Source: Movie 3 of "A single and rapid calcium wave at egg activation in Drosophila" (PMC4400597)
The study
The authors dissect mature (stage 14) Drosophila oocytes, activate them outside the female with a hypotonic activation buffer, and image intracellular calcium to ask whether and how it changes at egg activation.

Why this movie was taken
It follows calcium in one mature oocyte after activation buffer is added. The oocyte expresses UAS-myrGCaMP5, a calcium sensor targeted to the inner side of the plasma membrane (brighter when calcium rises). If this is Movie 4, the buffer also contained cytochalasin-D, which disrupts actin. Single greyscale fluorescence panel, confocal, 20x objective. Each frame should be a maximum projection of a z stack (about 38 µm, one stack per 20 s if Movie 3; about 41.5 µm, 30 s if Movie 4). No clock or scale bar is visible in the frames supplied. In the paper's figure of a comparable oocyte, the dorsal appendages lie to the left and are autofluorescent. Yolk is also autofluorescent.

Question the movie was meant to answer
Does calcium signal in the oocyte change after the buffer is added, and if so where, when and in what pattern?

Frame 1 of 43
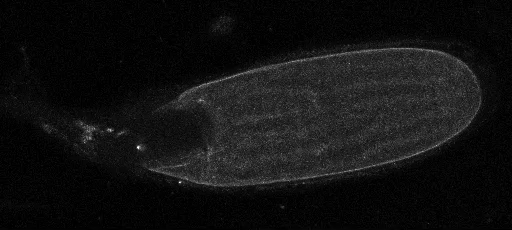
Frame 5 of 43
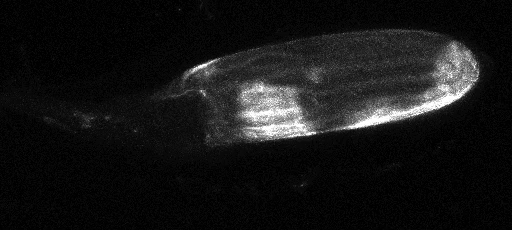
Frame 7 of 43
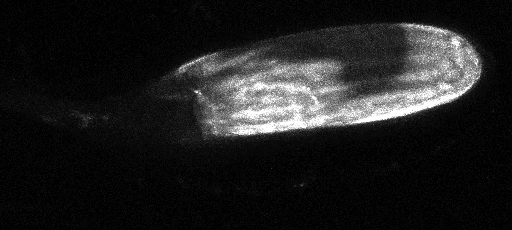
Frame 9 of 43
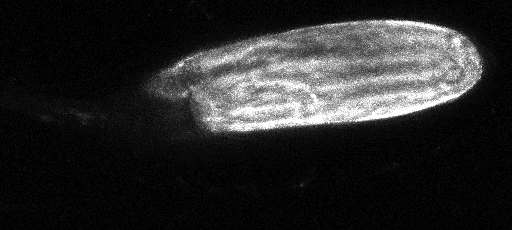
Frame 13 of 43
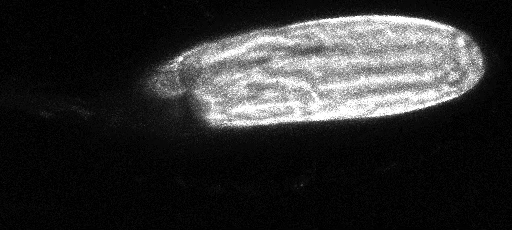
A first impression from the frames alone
Small isolated calcium foci fire on resting cortex ahead of the main fronts. Seen: at frame 4 separate spots sit on the anterior flank and its rim. At frame 5 a fuzzy spot sits on the visible face, surrounded by still-resting cortex, and the growing block absorbs it by frame 7. The rim spots could be a hidden wave coming over the horizon, but the mid-face spot is harder to explain that way. Inference: the cortex may ignite at several points, or the wave may jump between release sites, rather than spreading only from one origin. A rise arriving from deeper cytoplasm, or z slices taken at different times within one projection, are alternatives.

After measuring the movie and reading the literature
A small calcium patch lights near the front
As one fly egg is activated, a single small patch on its visible face brightens just ahead of the spreading calcium signal for one frame, but faint light in the gap means we cannot say it started by itself.

When a mature fly egg meets activation buffer, calcium rises at the surface and usually sweeps in from the posterior pole. The claim was that, in this egg, small isolated spots fire on resting cortex ahead of the main fronts. The test that would decide it, raw slices or faster imaging, cannot be run. A second test, whether the gap is truly at rest, came out partly against it.

What is seen is one spot, in one frame of one egg. In frame 5 a patch near x 314, y 75 rises 1.73-fold over frame 4, while 24 resting boxes stay at 0.88-1.08. It is about 15 SD above resting cortex, the egg is still over frames 4-7, and by frame 6 the anterior block has absorbed it.

In plain intensity the gap between spot and block looks resting. That misleads, because the gap started darker. Compared with its own frame-4 level, the weakest point between them is up 1.31-1.34-fold, above the resting 99th percentile of 1.18-1.31, and gap pixels 7-13 px from the block are up 4.5-6.6 levels where others at the same distance are near zero. The blurred edges of spot and block could add up to much of this, but a faint active path is not excluded. The ridge above the block is raised 9-18% too.

The other spots do not carry the claim. The frame-4 face pair is joined to a rim spot and lies where the block appears next. The rim spots sit on the visible edge, where a hidden wave could arrive.

I put a separate local start at about 0.45, a faint connection at 0.25, and timing within a 20 s stack at 0.25, since the front crosses the gap in about 0.4 frame. The spot does not lead the front afterwards: in frame 6 the edge is at x 329 beside it and 335-339 elsewhere.

With the same test, 0 of 3 other movies show a mid-face spot, although 2 clearly have separate anterior starts and one has a patch at the cell's edge beside a front.

Starting from several places is known. The Movie 3 caption names secondary anterior and lateral spread, and the nearest later paper describes calcium rising from multiple places around the cortex. Only the small peak itself is unreported in what I read. Its cause is untested, and nothing here extends beyond this egg.

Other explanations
(1) Spot connected to the block by a faint path along the ridge or below the surface, about 0.25. For: ratio saddle 1.31-1.34 above rest; gap +4.5 to +6.6 levels; ridge 9-18% up. Against: overlapping optical tails of spot and block may explain most of it.
(2) Slice timing within a projection, about 0.25. A stack takes 20 s; the block edge moved about 36 px from frame 5 to 6, so the roughly 13 px gap is about 0.4 frame. Against: spot and gap lie at similar distance from the mid-line, so similar depth is expected (inference); ridges weaken this. Not testable here.
(3) Debris, fold or crease, about 0.05. The crease lies 20-25 px below; the spot is absent in frame 4 and persists at plateau height.
(4) Hidden wave over the edge: viable for the rim spots, excluded for the mid-face spot.
Jump from block to a more excitable patch cannot be told from an independent start and is included in the 0.45.

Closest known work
Nearest: PMC8331238 (opened): 'an increase in calcium can occur from multiple places around the cortex', most often at 0 mOsm; infers that all parts of the egg can admit calcium. Same principle; treated as a class distinct from a full wave, with no small spots ahead of a front in the passages read.
PMC4400597 (source, opened): lateral starts; Movie 3 caption gives secondary anterior and lateral spread in this same movie; spot not mentioned.
PMC7044060 (opened, passages): water gives rises from multiple cortical points; needle pressure gives a local rise that does not spread.
PMC7252351 (opened): Trpm influx, Plc21C and IP3 receptor model; waves from the pole(s), about 1.6-2.1 µm/s.
PMC7253181, PMC4300085 (search results only): puffs and abortive waves elsewhere; leads only.
Kaneuchi 2015 and Hu & Wolfner 2019 were not found in the open collection.
Left as new: only the one small peak seen ahead of a block on the visible face.

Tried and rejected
Noise: rejected by 160 resting boxes and 24 ratio boxes. Drift: rejected for frames 4-7, 0.4 px or less; frames 2-4 move, so not compared. Fully resting gap: my first reading from intensity, withdrawn after the ratio and gap tests. Fixed-threshold detector: swamped by texture in s3. Moving-reference detector: recovered the spot but also flagged front fragments. Fixed-reference detector: remaining hits are anterior starts, front fragments (s2 frame 10, gap 2 px), the s3 upper-edge patch, small patches in s2 frames 16-18 near the appendage base, and s5 frame 10-12 patches of the retreating posterior signal, judged by position and by viewing, not blind.

